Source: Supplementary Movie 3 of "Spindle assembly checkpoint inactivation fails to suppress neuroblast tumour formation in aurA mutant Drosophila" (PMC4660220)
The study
The authors examine neuroblasts (neural stem cells) in brains dissected from third-instar Drosophila larvae. They combine mutations in aurA (Aurora A kinase) or sas-4 with loss of the spindle assembly checkpoint, and study mitotic timing, chromosome segregation and neuroblast number.

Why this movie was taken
It is the wild-type reference for movies of aurA mutants. It shows a live neuroblast expressing cyclin B-GFP (amount and location of cyclin B) and RFP-histone H2A (chromosomes). Three panels show the same field; they are unlabelled, but appear to be cyclin B-GFP alone (left, grey), RFP-histone H2A alone (middle, grey) and the merge (right, GFP green, RFP red). Spinning-disk maximum-intensity projections, one every 30 s at 25 °C. The printed clock (h:min:s) runs from -00:03:00 to 00:12:00; in the matching figure, zero is nuclear envelope breakdown. The scale bar is 5 µm in that figure; its length in the movie is not stated.

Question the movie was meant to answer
How do the level and location of cyclin B change, relative to the chromosomes, as a wild-type neuroblast goes through mitosis?

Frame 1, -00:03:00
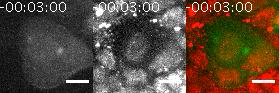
The cell at the centre is a larval neuroblast, a large stem cell that divides asymmetrically to renew itself and bud off a small ganglion mother cell. Cyclin B binds and activates Cdk1, which drives chromosome condensation, nuclear envelope breakdown and spindle assembly. As known from other work, the spindle assembly checkpoint restrains APC/C-Cdc20 until kinetochores are attached; APC/C then marks cyclin B for destruction, allowing anaphase and mitotic exit. Cyclin B-GFP therefore reports both how much of this regulator remains and where it acts, while histone H2A shows what the chromosomes are doing. This wild-type cell sets the normal timing against which aurA mutants will be compared.

Three minutes before envelope breakdown, the neuroblast is in late G2 or prophase, already loaded with cyclin B through its cytoplasm. Cyclin B is also concentrated at two foci, a strong one beside the nucleus and a fainter one on the opposite side near the cell edge, probably the separated centrosomes. Their inequality may reflect the unequal centrosome maturation known in neuroblasts, or simply depth. The histone signal still fills a rounded, faintly grainy nucleus, so chromosomes are not yet compact. Cyclin B is not clearly enriched there, though projection overlays cytoplasm on the nucleus. Smaller neighbouring nuclei are probably those of progeny.

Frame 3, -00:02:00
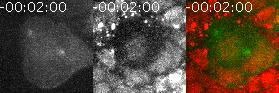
The neuroblast stays in prophase, with the cyclin B pool stable and the nucleus apparently intact. Cyclin B-GFP remains spread through the cytoplasm at about the same level, so there is no sign of net destruction. The same two foci persist on opposite sides of the nucleus in every frame, which strengthens the reading that they are separated centrosomes rather than chance bright spots. The fainter one, near the cell edge, brightens at -00:02:30 and has partly dimmed again by -00:02:00, so it is fluctuating, perhaps with depth, and gives no evidence of steady recruitment.

Histone H2A still fills a diffuse, rounded nucleus without distinct chromosomes, so any condensation is below what this weak signal can resolve. Cyclin B shows no burst of nuclear entry. Cdk1 activation is probably building in the cytoplasm and at the centrosomes, although this reporter shows cyclin B abundance and location, not kinase activity.

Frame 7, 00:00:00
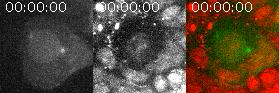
Cyclin B is moving into the nuclear region as the neuroblast reaches envelope breakdown. From about -00:01:30 its signal rises gradually over the nucleus, and by 00:00:00 it forms a rounded zone between the two centrosomal foci, clearly above the surrounding cytoplasm. Total signal does not obviously change, so this looks like redistribution rather than new synthesis, with no sign of destruction. In other cells, active Cdk1 promotes cyclin B import shortly before breakdown, placing the kinase beside lamins, nuclear pores and chromatin. The gradual start fits import, but a leaking envelope could add to it; without an envelope marker the two cannot be separated.

Histone H2A is now patchier, with brighter clumps inside the nucleus, consistent with condensing chromosomes. The stronger focus stays compact and bright, while the fainter one varies from frame to frame without a trend, so neither centrosome visibly gives up cyclin B to the nucleus.

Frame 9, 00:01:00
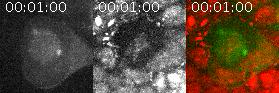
The neuroblast has entered prometaphase, and cyclin B reaches its highest level yet where the spindle should be forming. Its signal over the former nucleus takes its largest single step up by 00:00:30, then holds to 00:01:00 with no net fall, as expected if the checkpoint is still restraining APC/C-Cdc20 while kinetochores attach. The zone keeps a rounded, nucleus-like outline. *Drosophila* mitosis is semi-closed: in cultured S2 cells the envelope first opens near the poles, and membranes still surround early prometaphase chromosomes (PMC6003134). Cyclin B has therefore probably entered through such openings and is held by young spindle microtubules, chromosomes or surrounding membranes, which this reporter cannot distinguish. GFP-Mad2 lingers in a similar rounded zone in the study's wild-type Mad2 movie, which favours some general retention.

The two foci draw modestly closer and their axis tilts, mostly by 00:01:00, which fits poles settling onto a young bipolar spindle, although movement in depth could contribute.

Histone H2A loses its rounded nuclear outline and becomes a ragged, elongated mass lying roughly across the pole axis. Chromosomes may be starting to gather between the poles, but they do not yet form a tight metaphase plate.

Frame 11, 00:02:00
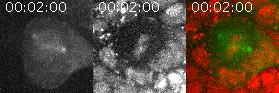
The neuroblast is assembling its spindle and congressing its chromosomes, while cyclin B moves from a broad cloud onto spindle-like structures. By 00:02:00 the rounded zone is less distinct, and cyclin B forms a streak running from the stronger pole toward the chromosomes, with a weaker, broader signal on the other side. This favours spindle microtubules as a major binding site, probably bundled kinetochore fibres, over simple retention by remnant membranes. The stronger pole stays bright apart from a dip at 00:01:30, so the streak does not visibly draw its cyclin B from that centrosome.

Histone H2A tightens stepwise into a narrow bar between the poles, nearly perpendicular to their axis: an early plate, still uneven. Pole spacing changes little, and the pole axis swings back by about 15 degrees, undoing most of its tilt since envelope breakdown. The young spindle is rocking rather than turning steadily toward a new orientation.

Cyclin B shows no clear overall loss, suggesting APC/C-Cdc20 is still held back; the movie cannot show whether every kinetochore is attached.

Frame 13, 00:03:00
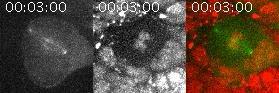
The neuroblast is extending its bipolar spindle and holding its chromosomes near the middle, as expected late in prometaphase or approaching metaphase. The two cyclin B poles move apart in both 30-s steps, by about a quarter in total, and the fainter one ends near the cell edge. Microtubule growth and outward sliding by motors probably drive this, although an axis levelling out of depth would also lengthen its projection.

Cyclin B now forms a sharper track running between the poles, with a brightening patch over the chromosomes, consistent with binding to spindle fibres and perhaps kinetochores or chromatin. The stronger pole stays bright and compact throughout, so its centrosome keeps its own cyclin B pool as the fibres load.

Histone H2A shortens into a two-lobed cluster. Its lobes lie across the spindle rather than toward opposite poles, so this is not anaphase. Cytoplasmic cyclin B shows no clear fall, giving no sign yet of strong APC/C-Cdc20 activity.

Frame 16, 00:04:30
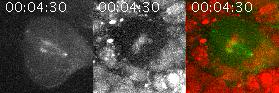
The neuroblast has reached a metaphase-like state, with its chromosomes aligned and its cyclin B still largely intact. By 00:04:00 the two-lobed histone H2A cluster has become an elongated bar midway between the poles and nearly perpendicular to their axis. The poles move only slightly further apart and the axis barely turns, so most of the spindle lengthening is over.

Cyclin B's single track resolves into two arms that fan out from the stronger pole and end in bright patches over the plate. This shape favours bundled kinetochore fibres, with extra cyclin B probably at their ends near kinetochores, although no kinetochore marker confirms it. The half-spindle toward the fainter pole holds much less visible cyclin B, which may reflect spindle asymmetry or depth.

Spindle and cytoplasmic cyclin B show no sustained fall, so large-scale APC/C-Cdc20-driven destruction is not yet evident. Alignment alone does not show that the checkpoint is satisfied.

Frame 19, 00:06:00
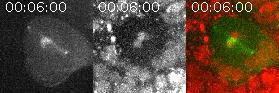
The neuroblast is holding in metaphase: its chromosomes stay aligned while cyclin B builds up at the plate. The two arms give way to a single track from the stronger pole, and the separate patches merge into one cluster by 00:05:30 that is brighter by more than a third at 00:06:00 than at 00:04:30. It covers only part of the histone bar, so cyclin B does not simply coat all the chromatin.

Fibres drawing together near the kinetochores, or the spindle rolling about its long axis, could explain the merging. Rolling alone should not brighten the cluster much, because overlap at different depths does not add in a maximum projection, so some recruitment is likely. In human cells cyclin B1 leaves kinetochores once they attach (PMC6446853), so a growing pool on aligned chromosomes is not easily read as unattached kinetochores; fibre ends are an alternative.

Histone H2A remains a short bar midway between the poles and never splits toward them. Pole spacing barely changes, so microtubule growth, shortening and motor forces are probably in balance. Cytoplasmic cyclin B shows no clear fall. APC/C-Cdc20 is therefore probably still restrained, or only starting to act.

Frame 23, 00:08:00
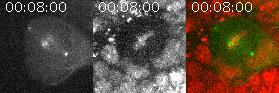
The neuroblast remains in metaphase, but cyclin B on its spindle is starting to decline. The plate cluster stays bright to 00:07:00, then loses peak brightness and breaks into smaller patches, spreading along the plate more than disappearing. The track from the stronger pole weakens by about a third between 00:06:00 and 00:08:00 but is still present. Both poles keep a clear focus, and cytoplasmic cyclin B hardly changes. Local APC/C-Cdc20 destruction could be starting on the spindle as the checkpoint is satisfied, but release into the cytoplasm or fibres spreading in depth could also weaken the track. In *Drosophila* embryos, spindle cyclin B is lost before the cytoplasmic pool, starting near the poles, whereas in cultured S2 cells the centrosomal pool is the most resistant (PMC6706241). The persistent polar foci here do not show a polar start.

Histone H2A lengthens slightly across the spindle by 00:07:00 and stays a single bar, so sister chromatids have not visibly separated. Its lengthening alongside the spreading cyclin B patches favours the spindle rolling, as suggested earlier. Pole spacing hardly changes, so anaphase elongation has not begun.

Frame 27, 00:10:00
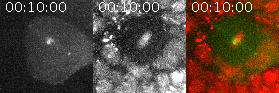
The neuroblast is still in metaphase, but its spindle, plate and centrosomes are all losing cyclin B, probably because APC/C-Cdc20 is becoming active as the checkpoint is satisfied. The plate patch shrinks steadily to about half its earlier area while its core stays bright, and the track fades to a trace. Both polar foci persist through 00:09:00, weaken at 00:09:30, and by 00:10:00 the stronger one has lost about half its signal and the one near the cell edge is barely above the cytoplasm. Cytoplasmic cyclin B falls only modestly. The compact core over one end of the histone bar is therefore the pool that resists longest. Fading of the poles before visible anaphase resembles *Drosophila* embryos more than S2 cells, whose centrosomal cyclin B persists well into anaphase (PMC6706241). However, the plate pool began shrinking before the poles dimmed, so this is not a simple wave from the poles. Release into the cytoplasm, or focus drift, could contribute.

Histone H2A becomes a shorter, more compact bar but stays single, and pole spacing hardly changes up to 00:09:30. Sister separation is therefore not visible, presumably because cohesin still holds the sisters together.

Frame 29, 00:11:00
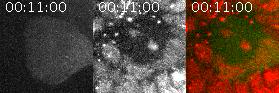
The neuroblast enters anaphase about 10 to 10.5 minutes after envelope breakdown, as its plate-associated cyclin B disappears. By 00:10:30 histone H2A has widened along the spindle axis into two closely spaced, incompletely resolved sets, and the bright cyclin B patch is almost gone. By 00:11:00 two separate chromatin masses lie toward opposite poles, with no visible chromatin bridge. From other work, APC/C-Cdc20 destroys securin as well as cyclin B, freeing separase to cut cohesin so that microtubules can pull sisters apart.

The abrupt loss at the plate strengthens the case for local destruction, although release could contribute. Cytoplasmic cyclin B dims but remains detectable, so loss on the spindle leads and mitotic exit is probably incomplete. The mass near the cell edge is fainter, probably because of depth, since sisters should receive equal DNA. No cleavage furrow is evident yet.

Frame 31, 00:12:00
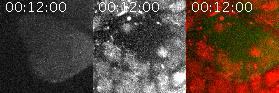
The neuroblast carries its sister chromatids through late anaphase while its cytoplasmic cyclin B continues to fall. The two histone H2A masses nearly double their separation in one minute, with the larger gain in the first 30 s, and become rounder. Both move outward at similar speed at first; the one near the cell edge then slows while its sister keeps going. Shortening kinetochore fibres and spindle elongation probably both contribute, but without visible poles they cannot be separated. No lagging chromatin is apparent between them.

Cyclin B-GFP is now diffuse, with no clear signal on chromatin, spindle or poles. The neuroblast is down to about half its level around envelope breakdown, while an adjacent cyclin B-positive cell keeps nearly all its signal, so bleaching alone is an unlikely cause and continued APC/C-driven destruction fits better. Low Cdk1 activity should permit spindle disassembly, envelope reformation and cytokinesis. At 00:12:00 the cell bulges outward around the chromatin mass near its edge, so it is elongating along the division axis and may be starting to shape a daughter. No definite furrow is resolved, so the recording ends before the two unequal daughters can be seen.

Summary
Cyclin B activates Cdk1 to drive a neuroblast into mitosis, and its destruction by APC/C lets the cell leave. This wild-type neuroblast began in prophase (-00:03:00) with cytoplasmic cyclin B and two probable centrosomal foci. From -00:01:30 cyclin B accumulated over the nuclear region, with its largest step just after envelope breakdown (00:00:30). During prometaphase it shifted onto the spindle while histone H2A gathered into a bar (about 00:02:00), and the poles moved apart by 00:03:00. The chromosomes were aligned by 00:04:00 to 00:04:30, with cyclin B on fibre-like arms ending at the plate. Metaphase then lasted about six minutes. Plate cyclin B grew to a maximum at about 00:06:00 to 00:07:30, and then its patch shrank; the spindle tracks weakened gradually from 00:07:00. The poles lost about half their signal between 00:09:00 and 00:10:00, and the remaining plate patch vanished by 00:10:30, as the sister chromatids began separating. Two chromatin masses were distinct by 00:11:00 and far apart by 00:12:00, without visible bridges or lagging chromatin. Cytoplasmic cyclin B had dimmed but not vanished. The cell was elongating, but no definite furrow was resolved, so cytokinesis was not seen.

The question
The movie answers this clearly for location and partly for level. Cyclin B goes from cytoplasm and centrosomes (-00:03:00) to the nuclear region (00:00:00 to 00:01:00), then to spindle fibres and plate-associated patches over part of the aligned chromosomes (00:04:30), where it builds up until about 00:07:00. It persists at poles and plate at 00:08:00, fades from both by 00:10:00 except for a compact bright plate core, loses that core by 00:10:30, and is only diffuse and dimmer at 00:12:00. The cell's total shows no obvious fall until about 00:08:30, is down by about a quarter at 00:10:00 and by about half at 00:12:00, relative to envelope breakdown. An adjacent cell keeps its signal, so bleaching explains little of this. The loss fits APC/C-driven destruction, but release and focus were not excluded, kinase and checkpoint activity were not reported, and this is one cell.

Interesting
First, cyclin B is unequal along the spindle: one pole and its half-spindle are brighter for most of mitosis (00:04:30). This could reflect the neuroblast's unequal centrosomes, but depth could produce it. Confidence is low to moderate. Full z-stacks with centrosome and polarity markers would test it.

Second, cyclin B at the plate covers only part of the histone bar, brightens after the chromosomes have aligned, and its patches merge and split (00:04:30 to 00:08:00). In human cells cyclin B1 leaves kinetochores on attachment (PMC6446853), so this pool may sit on fibre ends or be held differently in flies; a rolling spindle could change the view. I am fairly sure of the pattern, less of the cause. A kinetochore marker imaged in 3D, and checkpoint mutants, would help.

Third, the pools leave at different times: the plate patch starts shrinking first, the poles dim before anaphase, a plate core lasts to the end, and some cytoplasmic signal outlasts anaphase onset. In S2 cells, by contrast, the centrosomal pool persists well into anaphase (PMC6706241). Destruction may be local, with a slower cytoplasmic pool. Confidence is moderate for the order, low for the mechanism. Photoconvertible cyclin B, a non-degradable form and APC/C inhibition would separate destruction from release.

